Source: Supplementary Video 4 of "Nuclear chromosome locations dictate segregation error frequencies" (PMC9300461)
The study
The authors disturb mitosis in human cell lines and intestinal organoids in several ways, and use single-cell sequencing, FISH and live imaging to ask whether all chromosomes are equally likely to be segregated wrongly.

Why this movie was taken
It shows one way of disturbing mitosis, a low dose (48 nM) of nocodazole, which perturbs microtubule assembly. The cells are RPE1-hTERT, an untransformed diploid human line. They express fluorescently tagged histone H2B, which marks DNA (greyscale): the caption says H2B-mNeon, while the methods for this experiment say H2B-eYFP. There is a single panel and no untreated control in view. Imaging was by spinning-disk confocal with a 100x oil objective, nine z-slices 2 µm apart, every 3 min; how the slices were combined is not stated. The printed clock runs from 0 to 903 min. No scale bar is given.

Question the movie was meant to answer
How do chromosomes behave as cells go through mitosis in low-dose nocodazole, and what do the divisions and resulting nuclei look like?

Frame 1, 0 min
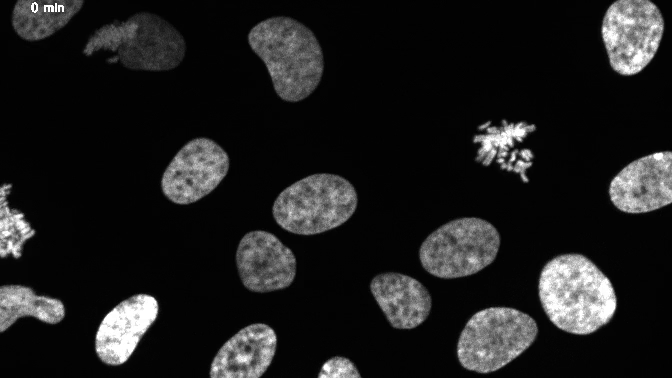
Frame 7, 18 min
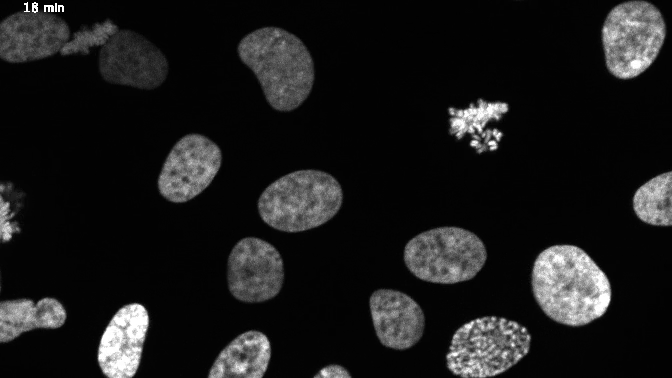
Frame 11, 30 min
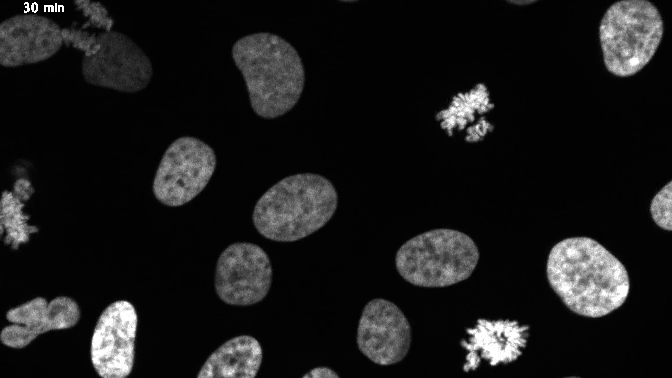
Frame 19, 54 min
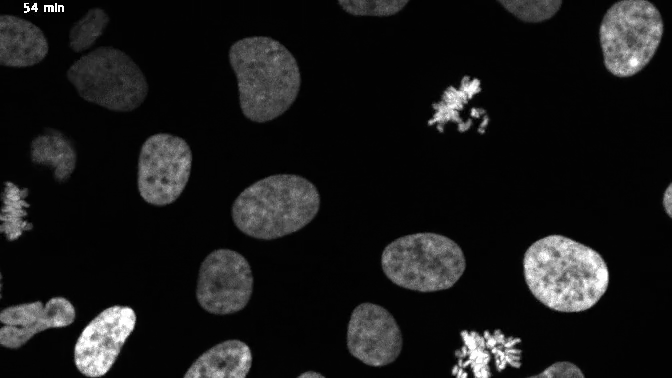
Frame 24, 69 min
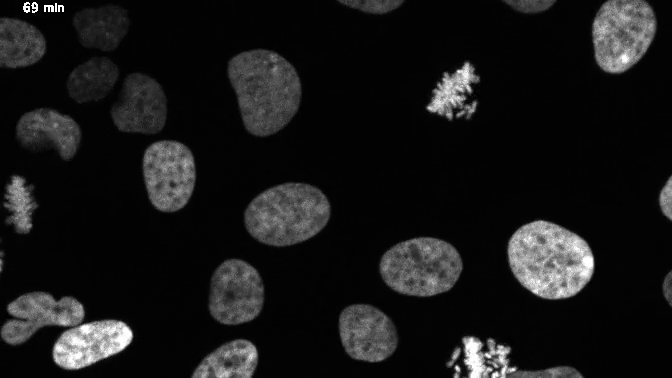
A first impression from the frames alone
Stragglers gather mostly on one side of the plate. Seen: the near-right and right-edge cells keep their stray groups on one side, and the left-edge cell keeps its lone piece on one side for over two hours. The cell entering at 276 min has a large cluster on one side and a single small piece on the other. The upper cell begins with rods on both flanks but soon keeps mostly one group. Inference: the two poles or half-spindles may not hold chromosomes equally, for example through centrosome age, which other work has linked to unequal kinetochore-microtubule stability. Alternatively, the chromosomes behind one pole at envelope breakdown reflect where they sat in the nucleus. Either would make missegregation non-random between daughters as well as between chromosomes.

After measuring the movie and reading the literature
Stray chromosomes often crowd one plate side
In a low dose of a microtubule drug, two of the three dividing cells that could be measured whole kept nearly all their stray chromosomes on one side of the plate and the third did not; the cause could not be tested in this movie, and a similar pole-to-pole inequality is already known.

The tests the explanation needs could not be run: there are no pole or centrosome-age markers and no z-stacks in this movie, and no second nocodazole movie. What follows is an observation on a handful of cells.

In low nocodazole, RPE1 cells form a plate while some chromosomes stay outside it. Strays lie strongly on one side in 2 of the 3 multi-stray cells that are wholly in view. The near-right cell carries about 12 chromosome equivalents against 1, later 5 against 0, with the same side ahead throughout. The 276-min cell carries about 14 against 2. The third, the upper cell, goes the other way: about 8 against 4, with a rod on each flank at frames 148-156. Two further cells, right-edge and bottom, are skewed but cut by the border. The left-edge cell has one piece, which cannot show asymmetry.

The measurement has failures that count against it. It could not isolate the left-edge piece. In the 276-min cell it reversed late, when neighbouring nuclei entered the box, and I excluded those frames after seeing this. Binomial values (8:0 p=0.008; 13:1 p=0.002; 8:4 p=0.39) treat grouped chromosomes as independent and so overstate the evidence.

Two cells show how a cluster arises. In the 276-min and bottom cells an off-centre hole opens in the chromosome mass, and the chromosomes beyond it become the larger stray group. The upper cell does not show this. That the hole is a spindle pole is inferred. In the U2OS movie with labelled spindles, three author-marked pairs gather at one pole and one at the other, after both asters began on one side. I therefore lean, at about even odds, towards geometry at envelope breakdown, the source paper's own account of chromosomes behind poles.

Centrosome age remains a serious rival. Gasic and colleagues found 68-72% of unaligned chromosomes at the old pole in RPE1 in low nocodazole, and the bias persisted after monastrol washout, which speaks against starting geometry as the cause of that pooled bias. Grouping by chance is also possible.

The first reader's consequence, biased errors between daughters, is not supported: strays rejoined the chromosome mass in all three cells where I could check.

Unequal sharing of strays between poles is thus already known. What remains is how lopsided single cells are, and two or three cells cannot settle it. Extended Data Fig. 3g-j, which shows this experiment, gives no count per side; Extended Data Fig. 4 was not opened.

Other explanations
1) Centrosome age (about 25% as main cause; may contribute to any cell). For: 67.8-71.8% of unaligned chromosomes at the old pole in RPE1 in 10 ng/ml nocodazole, about 33 nM by my conversion. Against as sole cause: at 72%, independent chromosomes give 8:0 either way 7% of the time and 13:1 or more extreme 6.5%. That is weak evidence: cells were picked for being striking and chromosomes are not independent. Not testable here.

2) Chance with grouped chromosomes and selected cells (about 20%). For: only 2 of 3 whole cells are strongly skewed, 8:4 is ordinary (p=0.39), and some inequality is expected in any cell. Against: the size of the skew in the near-right and 276-min cells.

3) Hidden strays, projection or clipping (about 5%). For: z-combination not stated, strays can overlie a tilted plate, two cells are clipped. Against: the near-right skew persists as the plate turns.

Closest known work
Nearest: PMC4579388 (Gasic 2015, eLife; opened). Same: RPE1, low nocodazole, unaligned chromosomes shared unequally between poles. Differs: pooled counts with pole-age markers; in the passages read, no per-cell split and no live history of the strays. Left as possibly new: how lopsided single cells are, and the ring-to-cluster sequence (2 cells); neither is established here.
PMC9300461 (source; opened). Same: chromosomes behind poles congress late. Differs: not split by pole in what I saw.
Abstracts only, not opened: PMC13258745 (peripheral and polar chromosomes interact poorly with the spindle), PMC4536468 (unequal half-spindles offset the plate), PMC11252449 (centrosome age and half-spindle asymmetry). None of these abstracts mentions a split of strays between poles.

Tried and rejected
Automated split for the left-edge cell (failed, 34% v 66%) and for the 276-min cell after about frame 105 (neighbouring nuclei counted; the side reversed): eye used, and these exclusions were made after seeing the result. Bottom-cell frames 16, 18 and 19: fit failed. First script failed on an import. Daughter bias: not supported where it could be checked; strays joined the main mass before anaphase in the near-right and right-edge cells, and in the 276-min cell merged into a rosette by frame 130. Not run: pole age, 3D counts, a permutation test that keeps groups together, a blinded count of every cell. Searches gave no abstract with per-cell counts.

